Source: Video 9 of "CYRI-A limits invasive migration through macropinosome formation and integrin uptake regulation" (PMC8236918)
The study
The authors examine CYRI-A and CYRI-B, two related proteins that bind the active form of the small GTPase RAC1. They film fluorescently tagged versions in cultured cells and ask what these proteins do in macropinocytosis (bulk uptake of fluid and membrane), integrin trafficking and cell migration.

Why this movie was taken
To view CYRI proteins together with an integrin, a cell-surface adhesion receptor, in living cells. Three clips play one after another, each introduced by a label: clip 1, a COS-7 cell with P16-GFP-CYRI-A; clip 2, a COS-7 cell with P17-GFP-CYRI-B; clip 3, a HEK293T cell with P16-GFP-CYRI-A. GFP is inserted inside each CYRI protein (cyan); all cells also express mApple-ITGA5, tagged integrin α5 (magenta). In clips 1 and 3 the panels are cyan, magenta and merge, left to right; clip 2 is probably the same. Yellow arrowheads were added by the authors to mark vesicles. Airyscan confocal, 9 s per frame, playback 10 frames per second; no clock in the frames seen. Scale bar 5 µm in clips 1 and 3.

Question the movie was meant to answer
Where are the CYRI protein and integrin α5 in the cell over time, and how do their distributions compare?

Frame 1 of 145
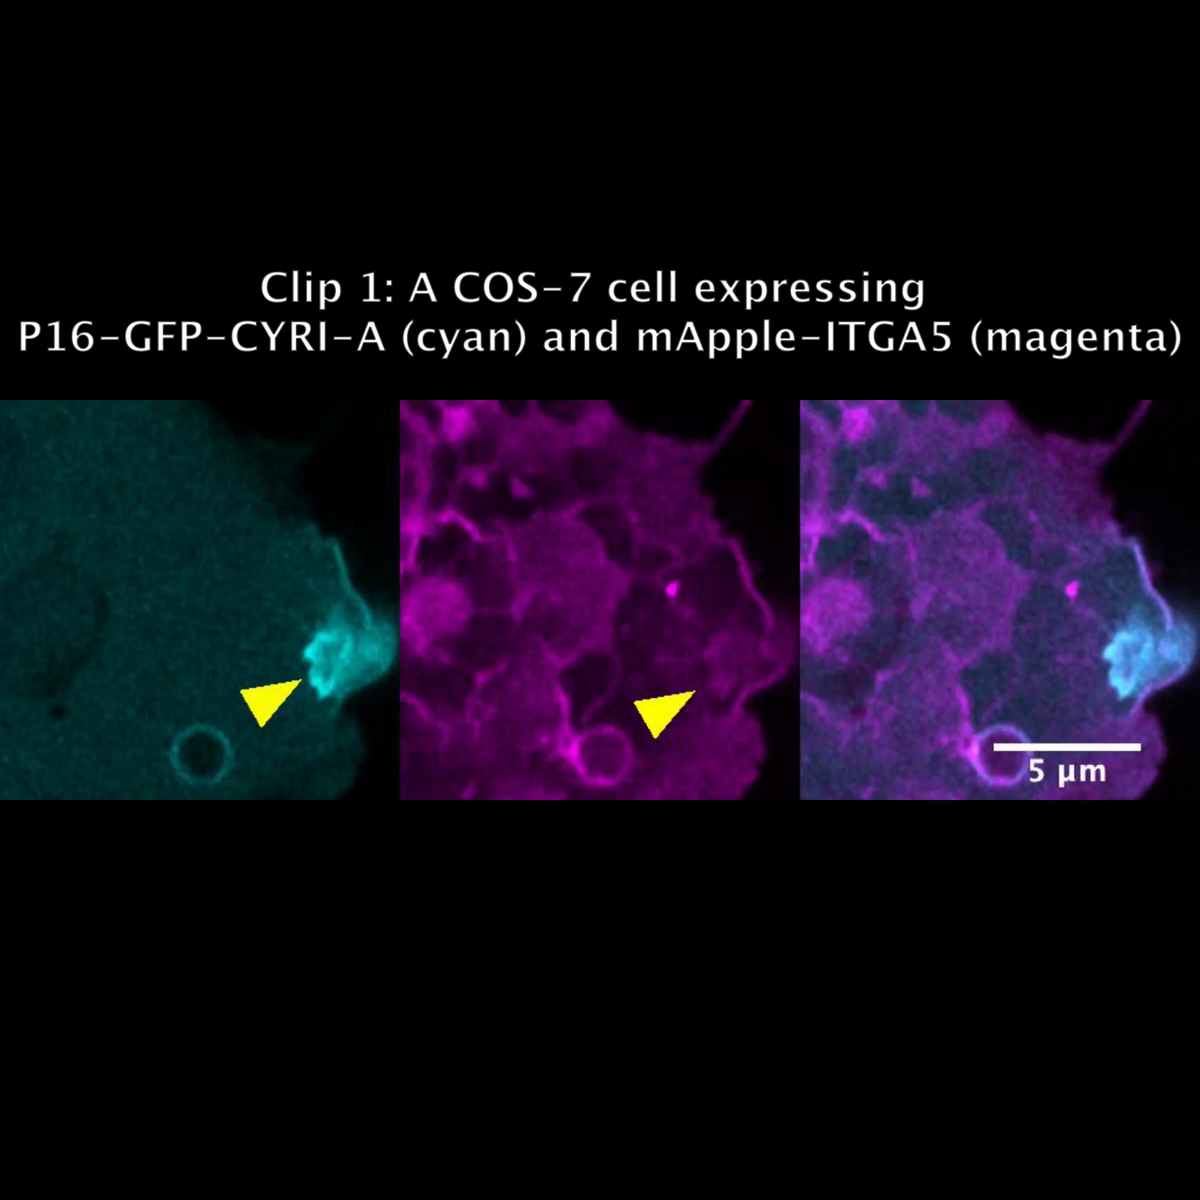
This COS-7 cell is remodelling its margin, probably by ruffling into a macropinocytic cup, and it already holds one large vesicle inside. From other work, active RAC1 drives the Scar/WAVE complex to build branched actin, which pushes up ruffles that can fold over and seal as macropinosomes. CYRI proteins bind active RAC1 and oppose that signal, which could help a cup stop protruding and close. Integrin α5, which pairs with β1 to bind fibronectin, sits in the plasma membrane, so any membrane internalised this way could carry it along. The movie asks whether the two proteins share these membranes, and when.

Much CYRI-A is diffuse in the cytosol, but it is strongly concentrated in a lobed patch about 2–3 µm across at the cell edge and along the adjoining margin. Integrin lines that margin too, yet is only modest in the patch, so CYRI-A is selectively enriched there rather than simply following the amount of membrane. Deeper in, both proteins coat a round vesicle about 2 µm wide, a size that fits a macropinosome, though its origin was not filmed. A small integrin-bright spot lacks obvious CYRI-A and is probably another endosome, so the overlap is partial.

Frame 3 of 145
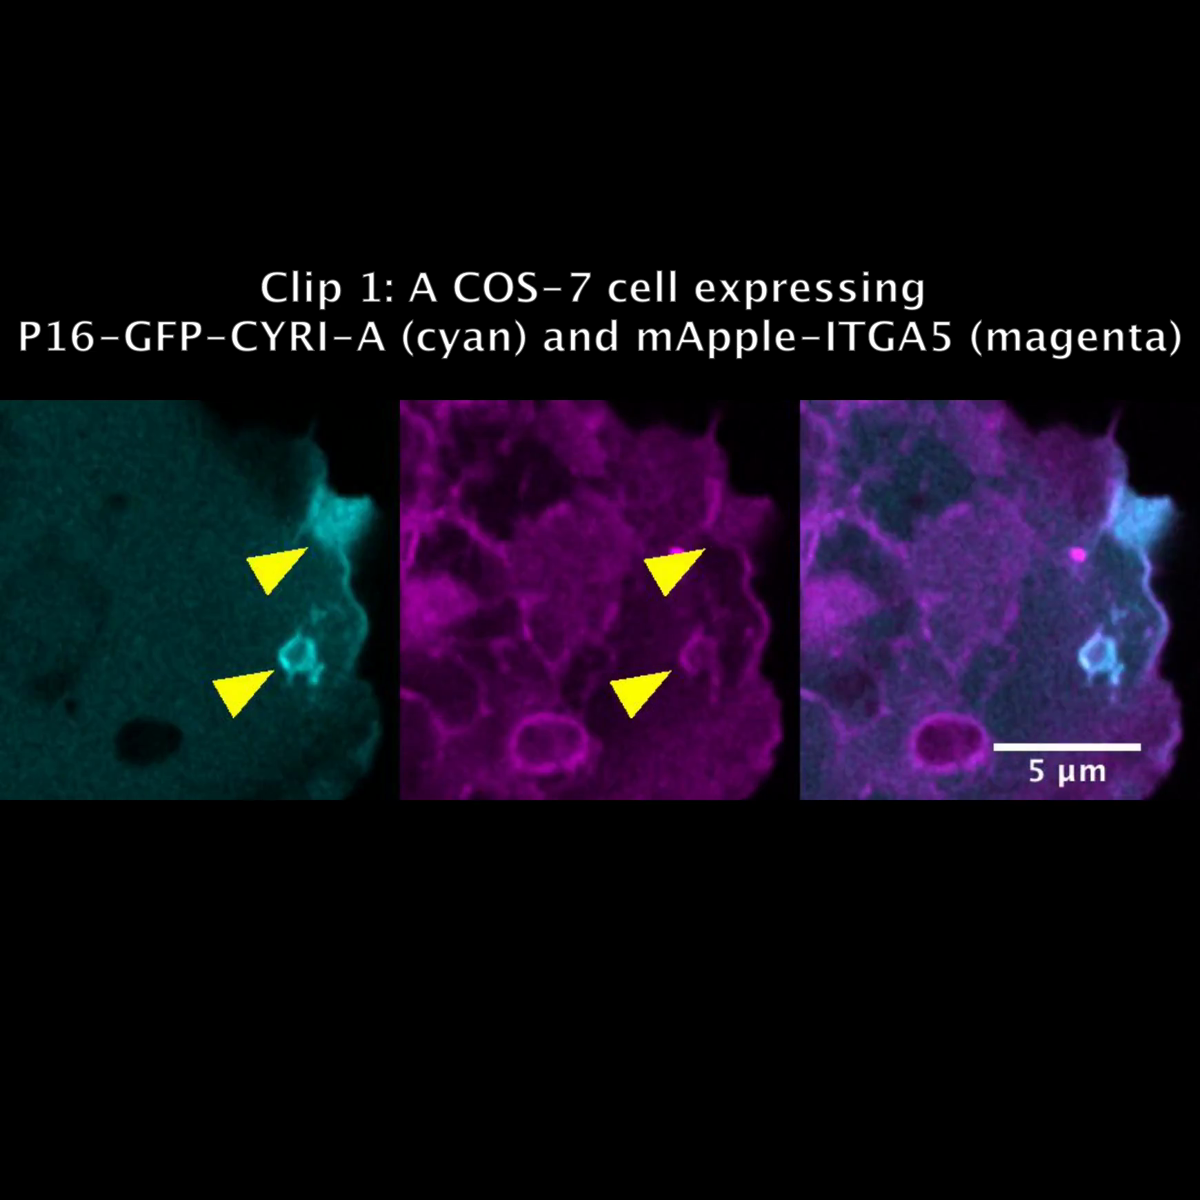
The cell seems to be resolving its CYRI-A-rich edge patch into an internal vesicle, while an older vesicle loses its CYRI-A. Within 9 s the patch becomes an angular, spiky structure behind the margin, and by 18 s it is a ring about 1 µm across with short projections, probably tubules or leftover membrane folds. This fits a macropinocytic cup closing, although sealing itself is not visible. Integrin α5 faintly outlines the same ring, so the membrane taken in carries some integrin.

The large inner vesicle has lost its CYRI-A coat by 9 s but keeps a clear integrin rim as it shifts inward. Loss of focus is therefore an unlikely explanation. CYRI-A probably binds early and reversibly, perhaps leaving as RAC1 is inactivated or the membrane lipids change, whereas integrin, a transmembrane protein, stays in the membrane.

Meanwhile the cell pushes out a new CYRI-A-rich protrusion farther along the margin, probably another ruffle.

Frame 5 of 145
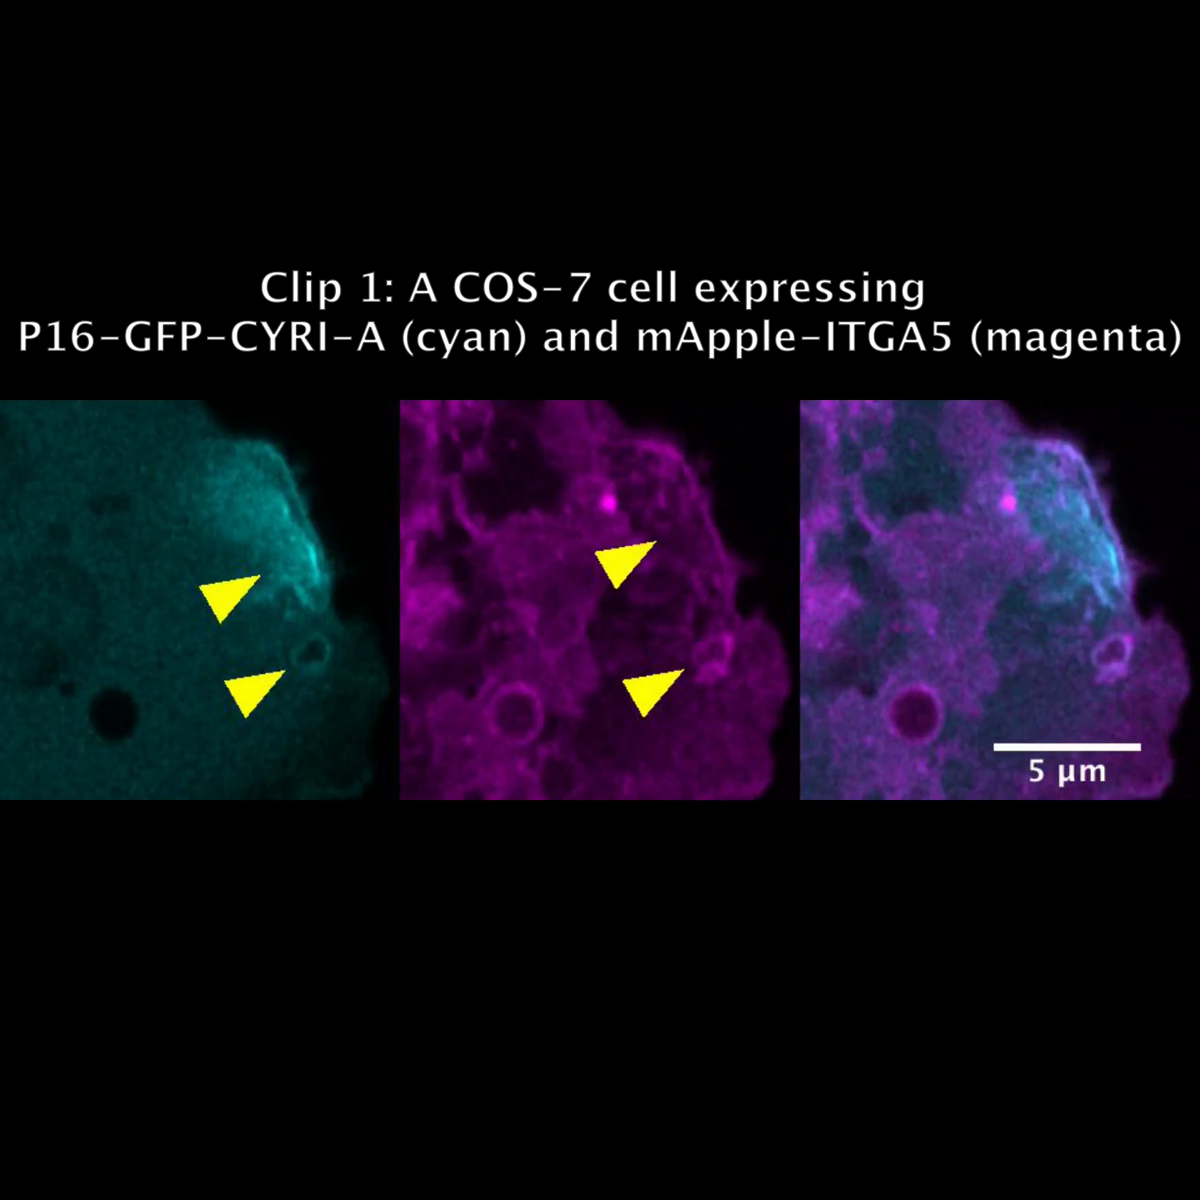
The smaller vesicle is now shedding CYRI-A while keeping integrin α5, the same sequence seen on the larger one. Its CYRI-A ring weakens at 9 s and is only faint by 18 s, while the integrin rim remains and becomes the dominant signal. CYRI-A stays bright in the nearby ruffle, so bleaching is an unlikely cause. This second case supports brief, reversible CYRI-A binding, probably ended by falling active RAC1 or a change in membrane lipids.

The vesicle also loses its spiky projections, and the large one rounds up from an oval, perhaps because the actin or membrane folds deforming them have gone.

At the margin, the CYRI-A-rich protrusion first flattens against the edge, then spreads into a streaked sheet about 5 µm long. The streaks probably mark folds of a collapsing ruffle. Integrin lines this edge and some folds, but is less concentrated there than CYRI-A. A CYRI-A-bright, integrin-poor spot appears beside the ruffle at 9 s and is gone 9 s later, so its fate is unclear.

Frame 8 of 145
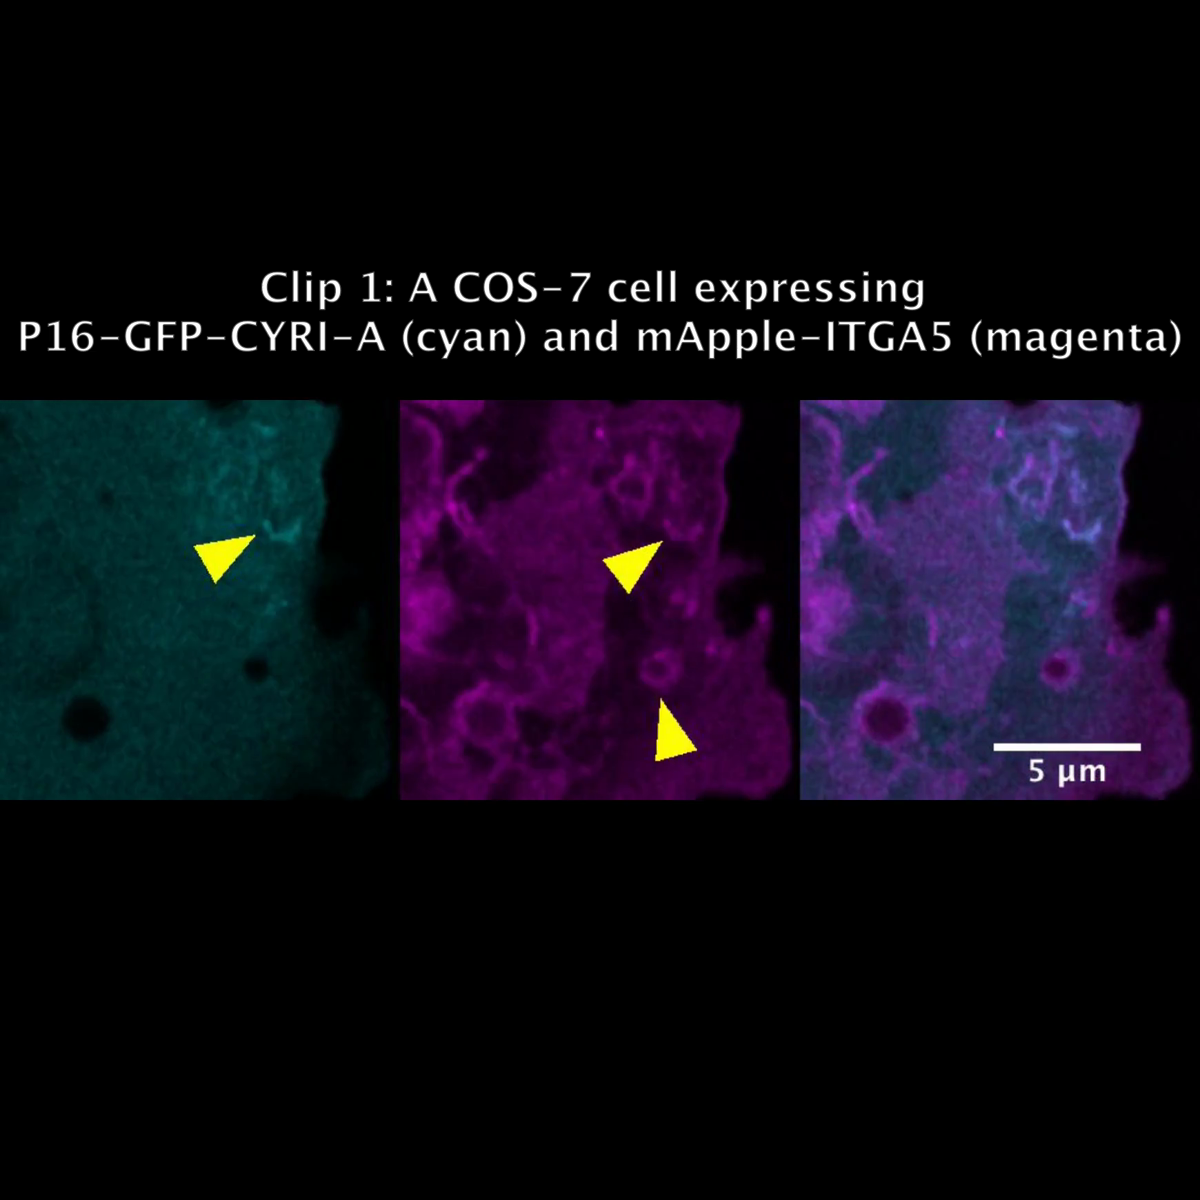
The cell converts its ruffle into internal membrane carrying both proteins. For 18 s the CYRI-A-rich sheet stays on the cell, with CYRI-A gathering along the margin and at the corner nearest the smaller vesicle. The edge itself pushes out again by only about 1 µm, and only at the end farther from that vesicle, so this is folding back with a weak re-extension rather than sustained advance. Within the next 9 s the broad CYRI-A signal clears and the edge draws back, leaving irregular loops and a curved strand behind an integrin-lined margin with little CYRI-A. These are probably folds or forming macropinosomes; closure is not resolved. CYRI-A is strongest on the strand, while the loop farther in is relatively richer in integrin α5. CYRI-A therefore seems to move from ruffle to internalising membrane, perhaps by rebinding from the cytosol.

The smaller vesicle has no CYRI-A rim after 9 s, but its integrin rim extends a tail about 2.5 µm toward the margin by 18 s, which is gone at 27 s as the vesicle rounds up. The tail may be a recycling tubule or a lingering surface connection, so loss of CYRI-A need not mark the moment of sealing.

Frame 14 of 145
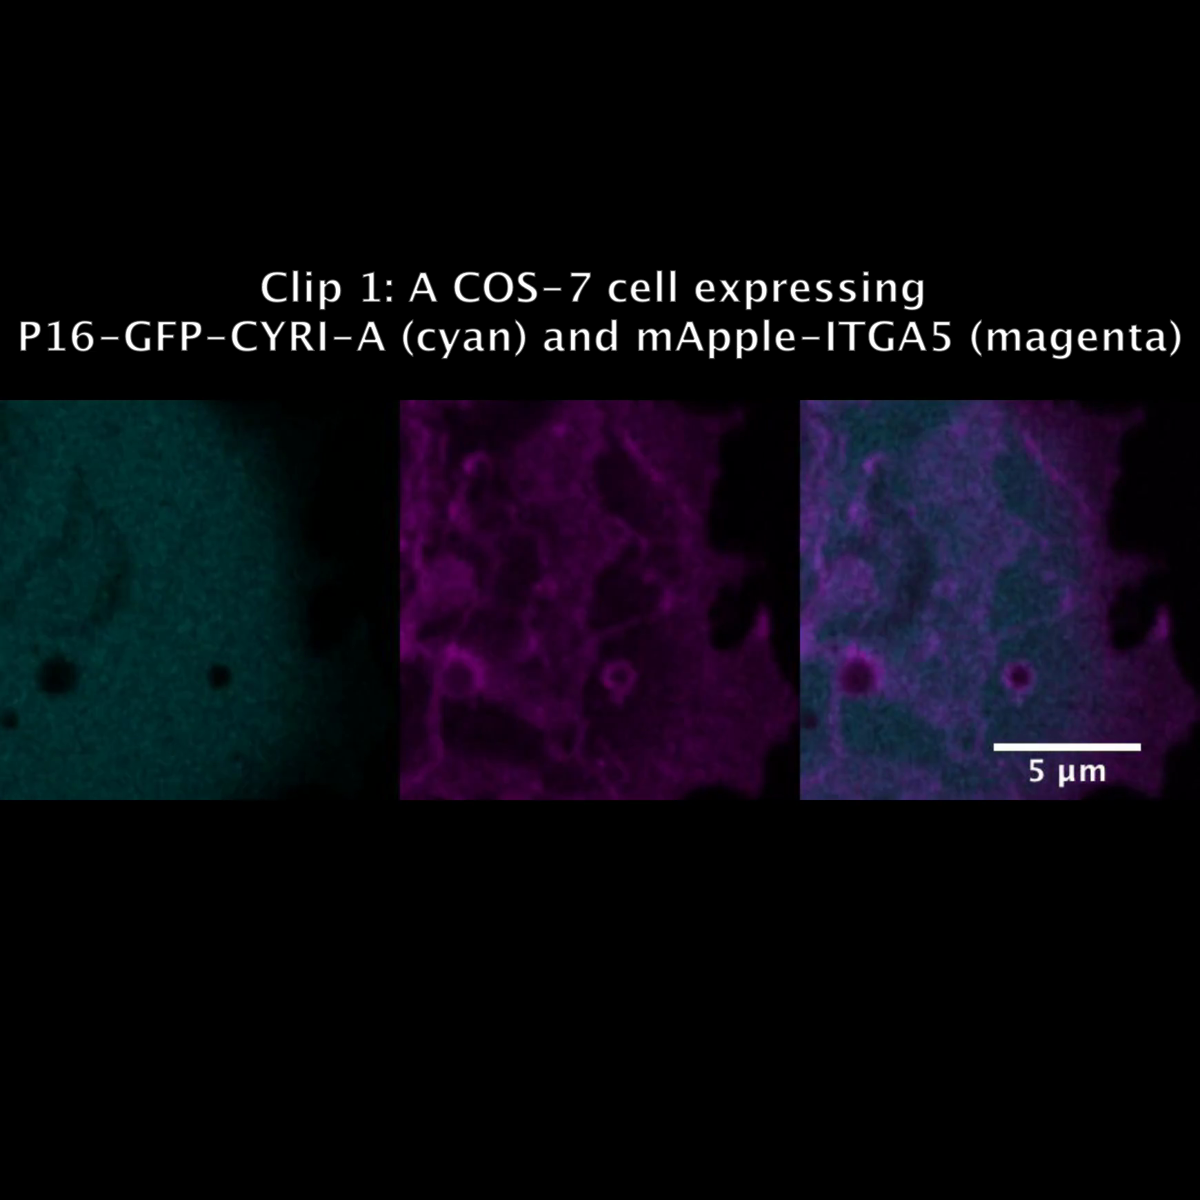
The cell finishes its burst of ruffling and clears CYRI-A from the membranes left behind, while integrin α5 stays on some of them. Within 9 s the loops and strand become a cluster of short, bright CYRI-A segments, many also carrying integrin, so this is probably ruffle membrane breaking into folds or tubules. By 18 s only a few CYRI-A spots remain, and by 27 s none. Cytosolic CYRI-A persists, which suggests release or dispersal rather than bleaching alone. Integrin-rich spots and a small ring remain near the margin for another 9–18 s, then fade or leave the focal plane.

The margin becomes spiky and locally retracts. Integrin still marks its membrane, but cytosolic CYRI-A now fades out well short of the edge, so this zone has probably thinned as RAC1-driven protrusion subsided.

Both older vesicles move about 1–2 µm inward, keep integrin rims and do not regain CYRI-A, so its binding stays confined to the early stage. The smaller one briefly grows short projections, possibly recycling buds, though no fission is resolved.

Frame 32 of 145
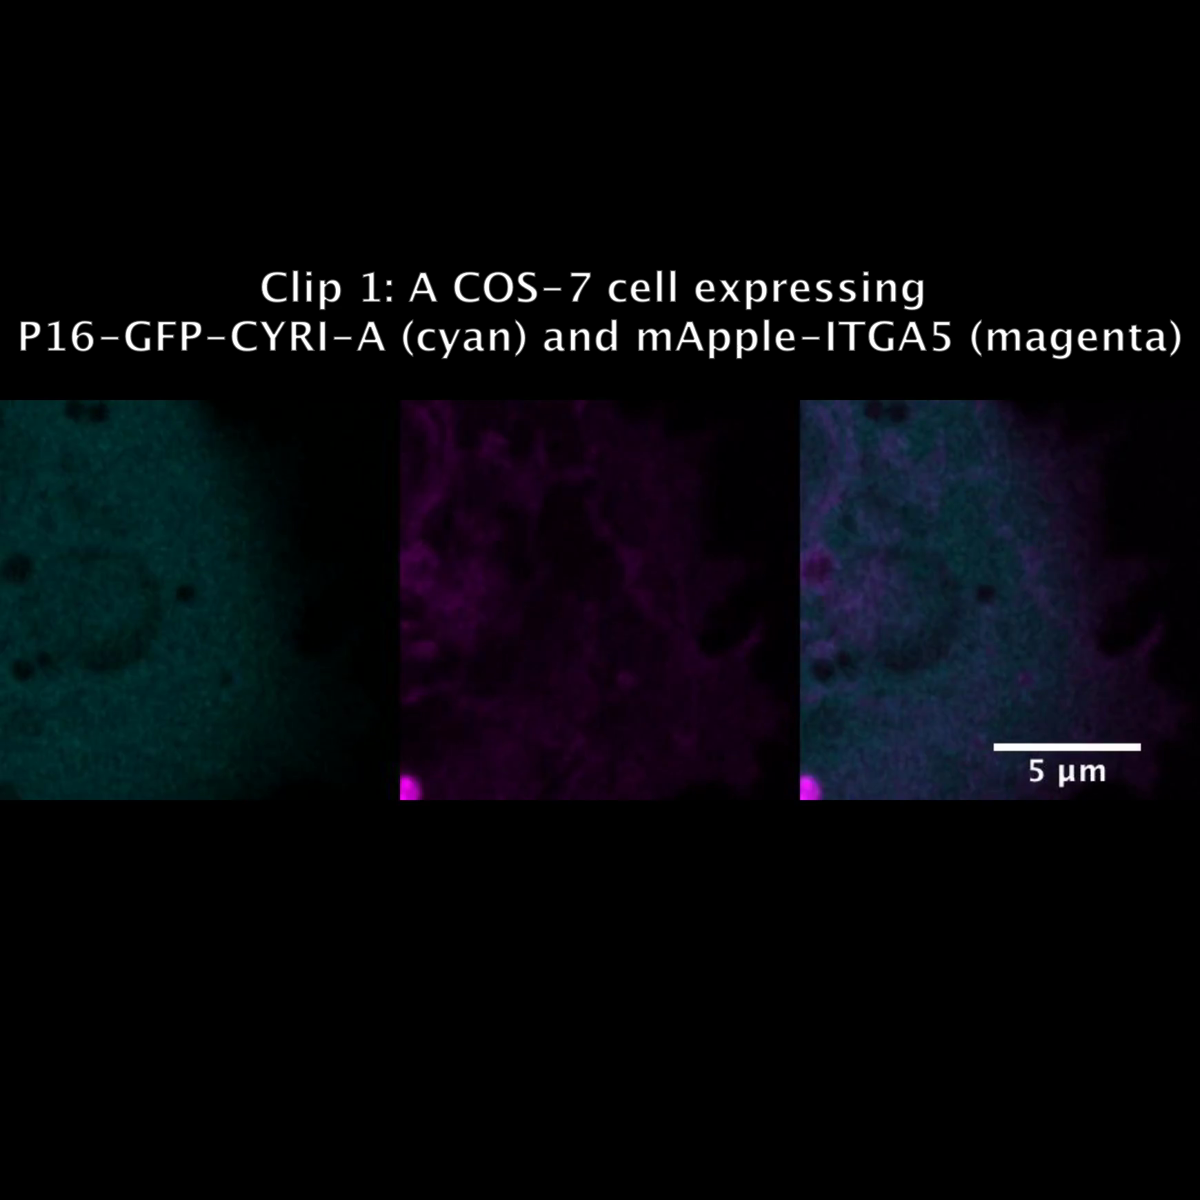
The cell is now in a quiet phase, maturing internal vesicles without recruiting CYRI-A to any visible membrane. Over about 160 s the margin stays thin and spiky, no new CYRI-A-rich ruffle appears, and CYRI-A remains cytosolic. This strengthens the case that its binding accompanies active ruffling and early uptake, probably when RAC1 is active.

Vesicles show up as holes in the cytosolic CYRI-A. The large one moves about 3 µm and reaches the edge of the view by 80 s, shrinking from about 1.4 to 1.0–1.2 µm; it was about 1.8 µm across soon after losing CYRI-A. In macrophages, macropinosomes shrink by losing ions and water, which also frees membrane for budding (PMC9203271), so similar maturation is likely here. Its integrin α5 rim stays about twice the cell's average for as long as it can be followed. A vesicle of similar size with an equally clear rim appears later, perhaps the same one returning. The smaller vesicle, about 0.8 µm, becomes hard to tell from its neighbours. Several vesicles have little integrin, so this cargo is unevenly distributed. Integrin dims about twofold across the whole cell, while cytosolic CYRI-A falls by only about 15%; this probably reflects mApple bleaching rather than sorting from the rims.

Compact, integrin-bright spots appear near the margin and later deeper inside, without CYRI-A enrichment. They are probably endosomal carriers, but their routes cannot be followed.

